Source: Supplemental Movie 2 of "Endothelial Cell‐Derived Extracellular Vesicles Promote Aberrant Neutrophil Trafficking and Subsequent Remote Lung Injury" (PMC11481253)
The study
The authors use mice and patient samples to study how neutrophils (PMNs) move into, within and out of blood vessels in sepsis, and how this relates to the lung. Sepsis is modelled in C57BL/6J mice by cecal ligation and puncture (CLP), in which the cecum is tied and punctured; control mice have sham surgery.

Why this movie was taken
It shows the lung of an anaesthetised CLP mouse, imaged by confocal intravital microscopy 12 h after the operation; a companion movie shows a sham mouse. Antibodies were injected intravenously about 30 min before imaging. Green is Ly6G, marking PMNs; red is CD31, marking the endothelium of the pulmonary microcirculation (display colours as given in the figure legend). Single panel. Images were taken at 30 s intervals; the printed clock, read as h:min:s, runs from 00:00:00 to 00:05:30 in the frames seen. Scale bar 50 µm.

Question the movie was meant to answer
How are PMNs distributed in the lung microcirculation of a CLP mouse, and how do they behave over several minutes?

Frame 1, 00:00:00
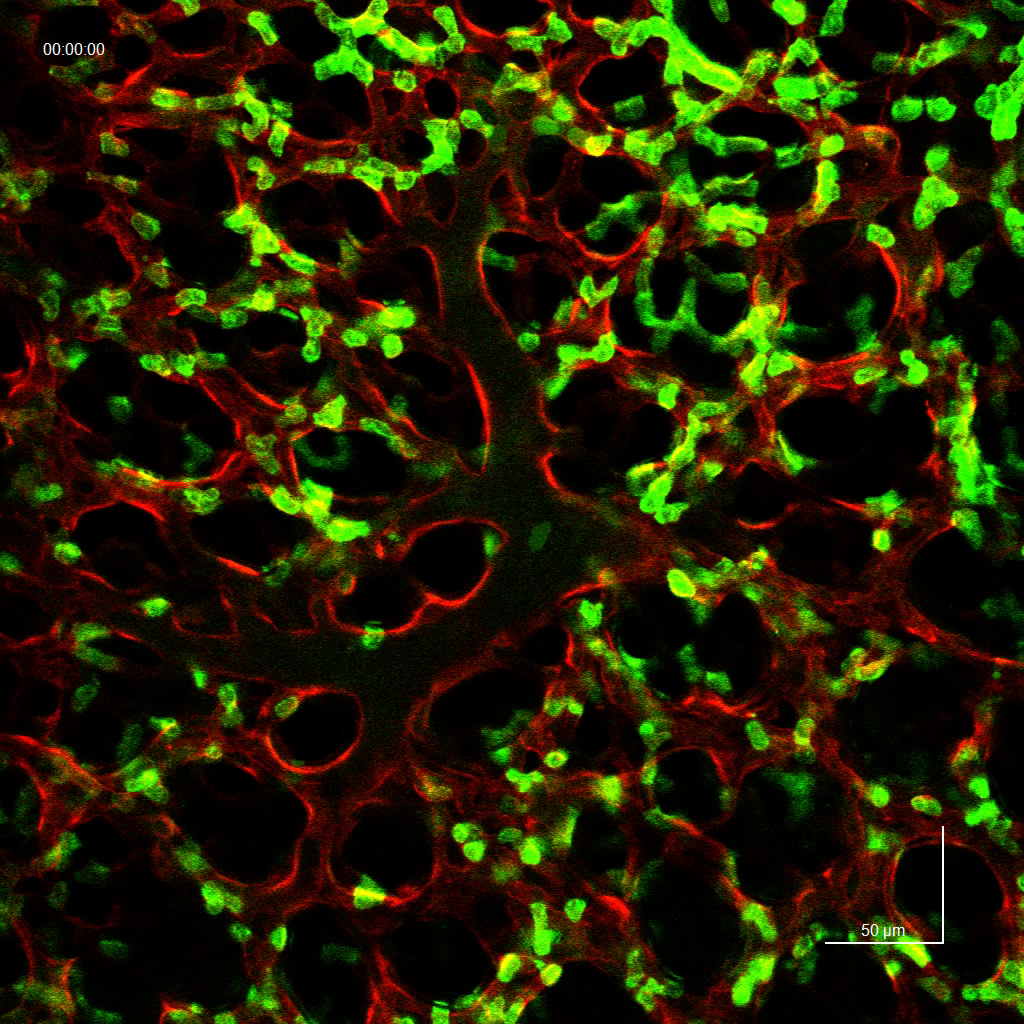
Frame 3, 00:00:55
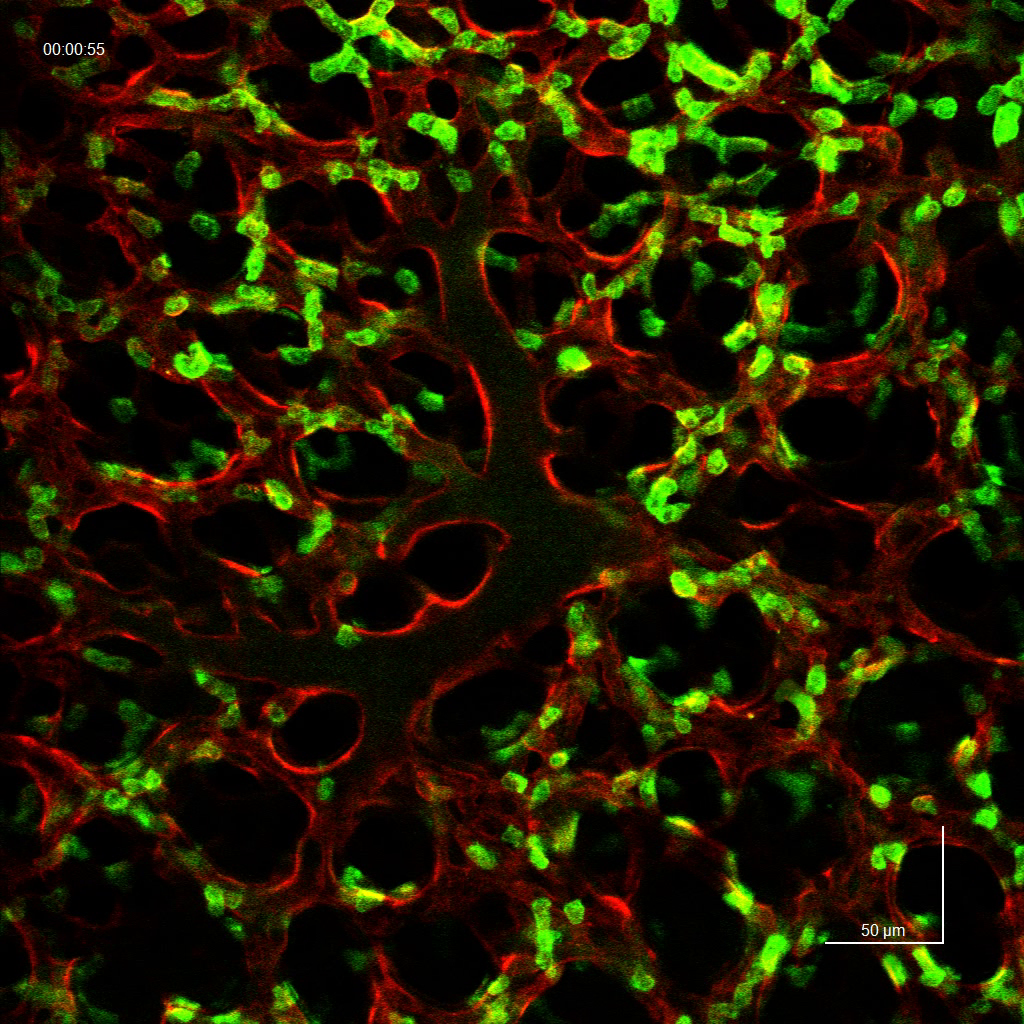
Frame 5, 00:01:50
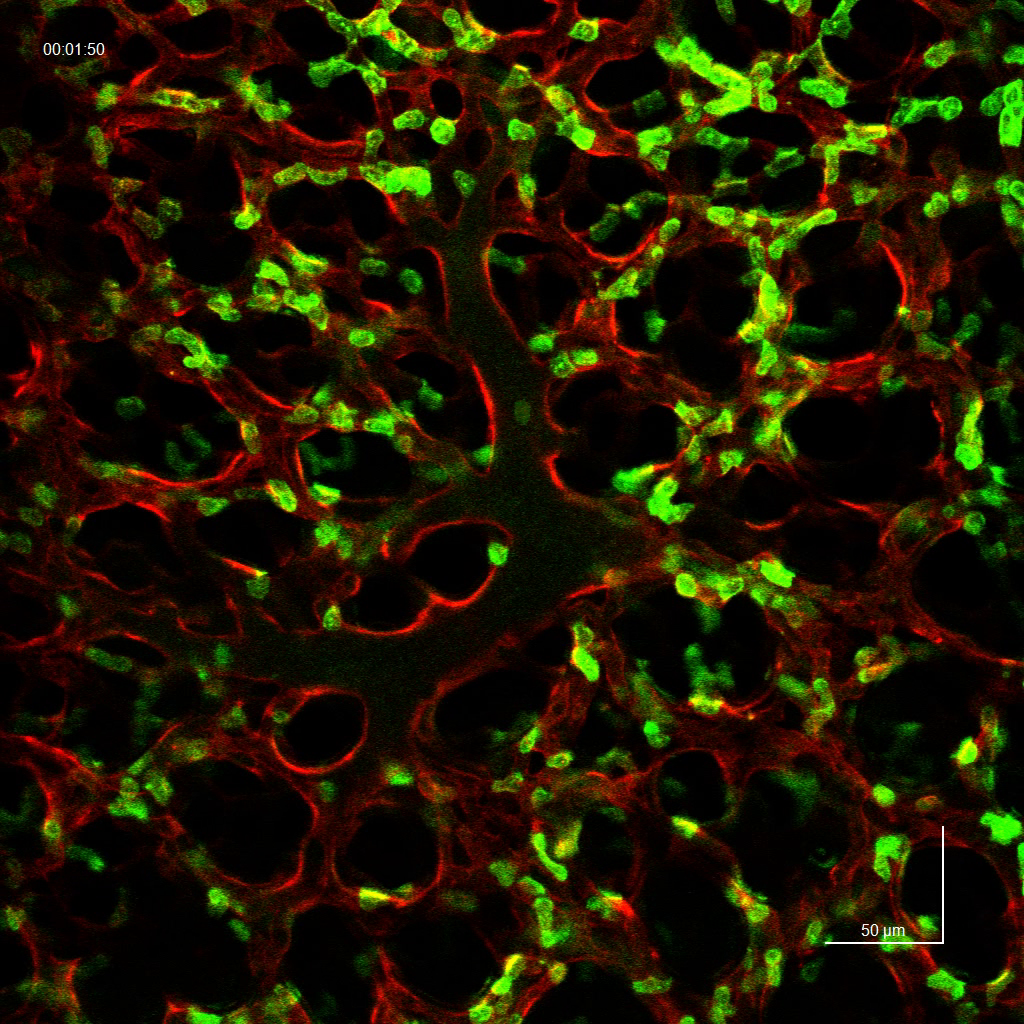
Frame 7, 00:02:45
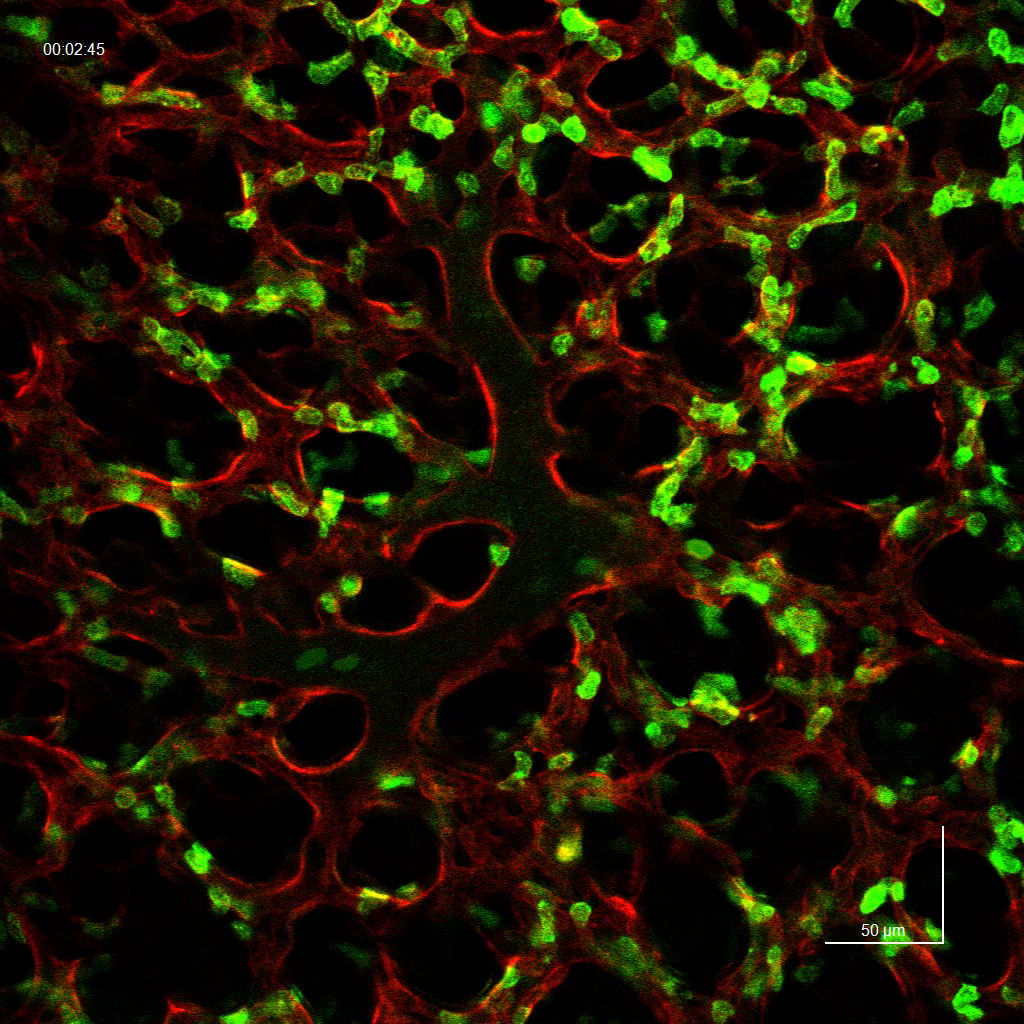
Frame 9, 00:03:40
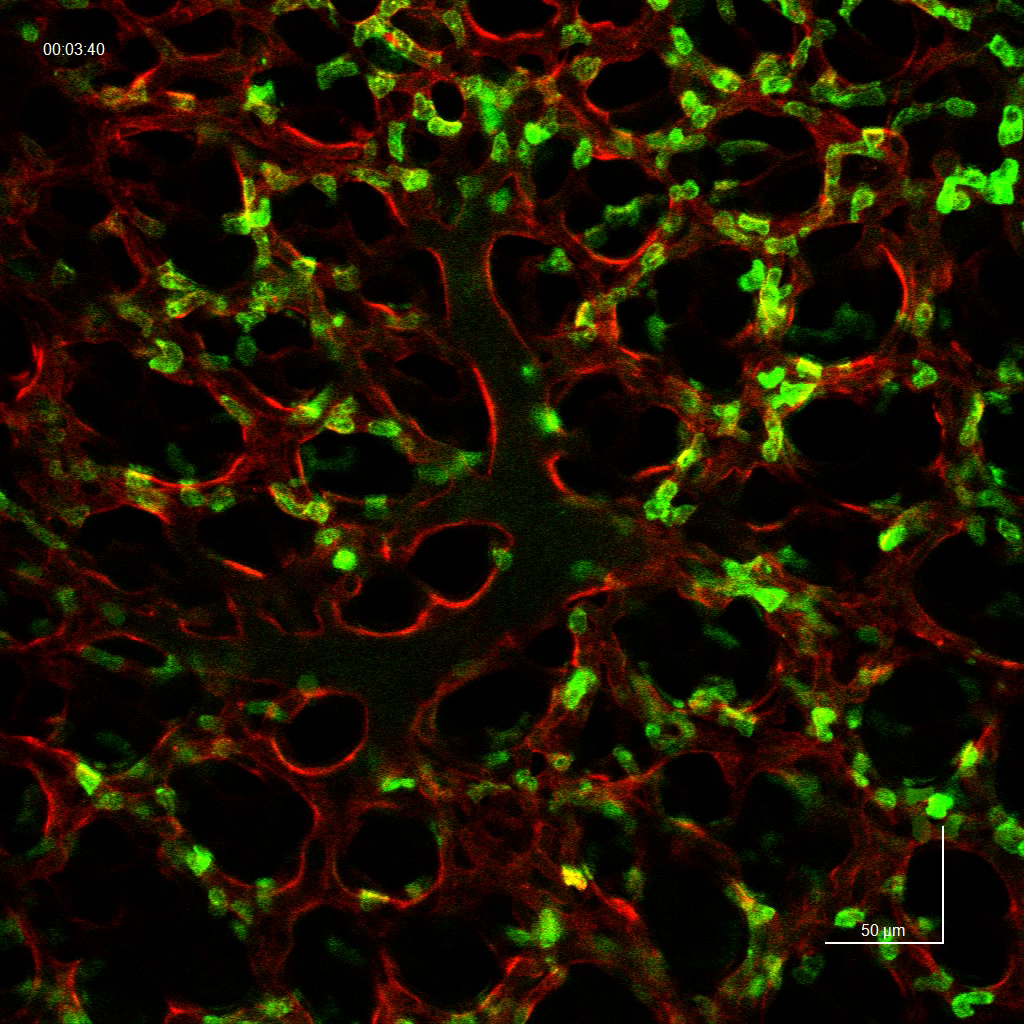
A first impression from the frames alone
Dim, branched Ly6G profiles over airspaces keep their site for the whole movie while changing shape. Seen: a dim Ly6G profile inside the large alveolus is two-armed at the start, an arc by frames 3-4, a flat band around frames 5-6, roughly triangular near frame 10 and L-shaped at the end. A branched profile in the smaller airspace also persists while its limbs separate and rejoin. PMNs in the in-focus mesh turn over around both. Known: capillaries on an alveolar floor or dome look branched when seen face-on. Inference: most likely PMNs shuffling within a deeper capillary patch with slow exit. Less likely but more interesting, cells are crawling on the airspace side, or one cell is extending processes. The intravenous antibody favours intravascular cells but does not exclude labelled cells that later crossed.

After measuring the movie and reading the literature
Branched glow is probably neutrophils in deeper capillaries
Two dim branching shapes that seem to sit in air sacs of one septic mouse lung are most likely several neutrophils moving along fixed, out-of-focus capillaries in the air-sac wall, not one branching cell, although a single image plane cannot prove which side of the wall they are on.

What cannot be tested comes first: this movie is one plane without a plasma dye or airspace label, so which side of the alveolar wall the cells lie on is inference.

Seen: in the lung of one mouse 12 h after cecal ligation and puncture, dim branched Ly6G shapes lie over two dark airspaces. Both are occupied in 13 of 13 frames while their outlines change as described; drift is at most about 7 px. Their areas are 299-581 and 274-368 µm², against a median of 83 µm² for 65 isolated neutrophils, so each is several cells.

Do the cells follow vessels? Summed over time, green at both sites traces a fixed network with dark holes. Three limbs changed occupancy, and all three lie on CD31 seen while empty. The right limb after exit reads 1.9-2.5 against 0.3-0.7 beside it. The middle limb before entry reads 3.15 against 0.39-0.64 for nine placebo placements and 0.8 in a matched surround. The third, in the small airspace, adjoins a visible strut and is a weaker case. Colour bleed is too small to explain this. Over the whole field, 17 of 20 newly occupied regions had more CD31 beforehand than their surround, against 17% of 400 placebo discs.

Against: the same count in the paper's other septic movie with these labels, S3, was 12 of 35, with another 12 below surround, close to its 26% placebo. Sham S1 gave 4 of 6. The rule therefore holds in this movie and should not be carried further; the reason for the S3 failure is untested. In S2 itself one region was darker than its surround.

The best explanation remains neutrophils moving in file through face-on capillary patches just off focus, about 88%, for these two sites only. 'Slow exit' is not supported at the large site; the small one is slow over two minutes (95th-98th percentile) but ordinary at 5.5 min (61st), and was chosen because it persisted.

No persistent branched profile was seen in 0 of 4 other movies' sampled frames beyond this one: S1, S3, S4 and S7 show none. Dextran-filled S4 and S7 do show branching capillary nets across alveolar faces.

The source paper reports capillary entrapment and more neutrophils after sepsis; Figures 2C/D, 3G and 5G do not address these profiles. Supplementary figure images could not be opened. Neutrophil 'trains' confined to alveolar capillaries are published after kidney injury (PMC12077900). Little is left as new. The practical point is caution: dim Ly6G over a dark airspace should not, by itself, be counted as an alveolar neutrophil.

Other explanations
Airspace-side (extravasated) crawling PMNs: about 0.05. For: dim, no bright CD31; S3 count does not support a general tract rule; a tract beneath cannot place a cell on one side. Against: 3 of 3 changing limbs on a prior CD31 tract, holes not entered, antibody intravenous 30 min before.
Subendothelial/septal PMNs following capillaries: about 0.05. Not separable at this resolution; nothing favours it.
One cell extending processes: <0.01. Area of several typical PMNs; separate limbs with gaps in f1 and f3-5.
Drift, focus or display artefact: about 0.01. Registered, small drift; limbs change independently. Focus may modulate brightness.

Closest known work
Nearest: PMC12077900 (passages opened): after acute kidney injury, lung intravital imaging shows neutrophils lining up in alveolar capillaries as 'trains' without extravasation, crawling or arrested. Same: multi-cell files in alveolar capillaries in remote lung inflammation. Differs: AKI not CLP; 3D time-lapse; monocytes labelled. Left as new: only the CLP setting and the face-on view of two patches, which is not a biological advance.
PMC12126238 (passages opened): 75% of lung neutrophils had prolonged transit with deformation in narrow capillaries. Differs: single-cell tracking, physiological state.
PMC9289271 (passages opened): LPS lung two-photon imaging; notes leukocytes trapped in capillaries. Less close.
PMC13419584 (abstract opening only, not opened): neutrophil deformation in capillary transit.

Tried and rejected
Went against or failed: S3 tract count 12 of 35, with 12 of 35 below surround, near its 26% placebo; S3 pixel AUC only 0.56-0.76 and S1 0.61-0.95; S1 2 of 6 indeterminate; S2 3 of 20 not positive, including 1 darker than surround; slow exit failed at the large site and lasted only at short lags in the small one; only 9 placebo shifts fitted around the middle limb.
Rejected: single branching cell; red bleed-through as source of the tracts. Airspace crawling is disfavoured, not excluded. First hand-placed limb boxes missed the middle limb and were replaced by data-driven masks. S1 frame 1 appears to be a near-copy of its last frame (difference 1.1 against 12.3 to frame 2) and was dropped.

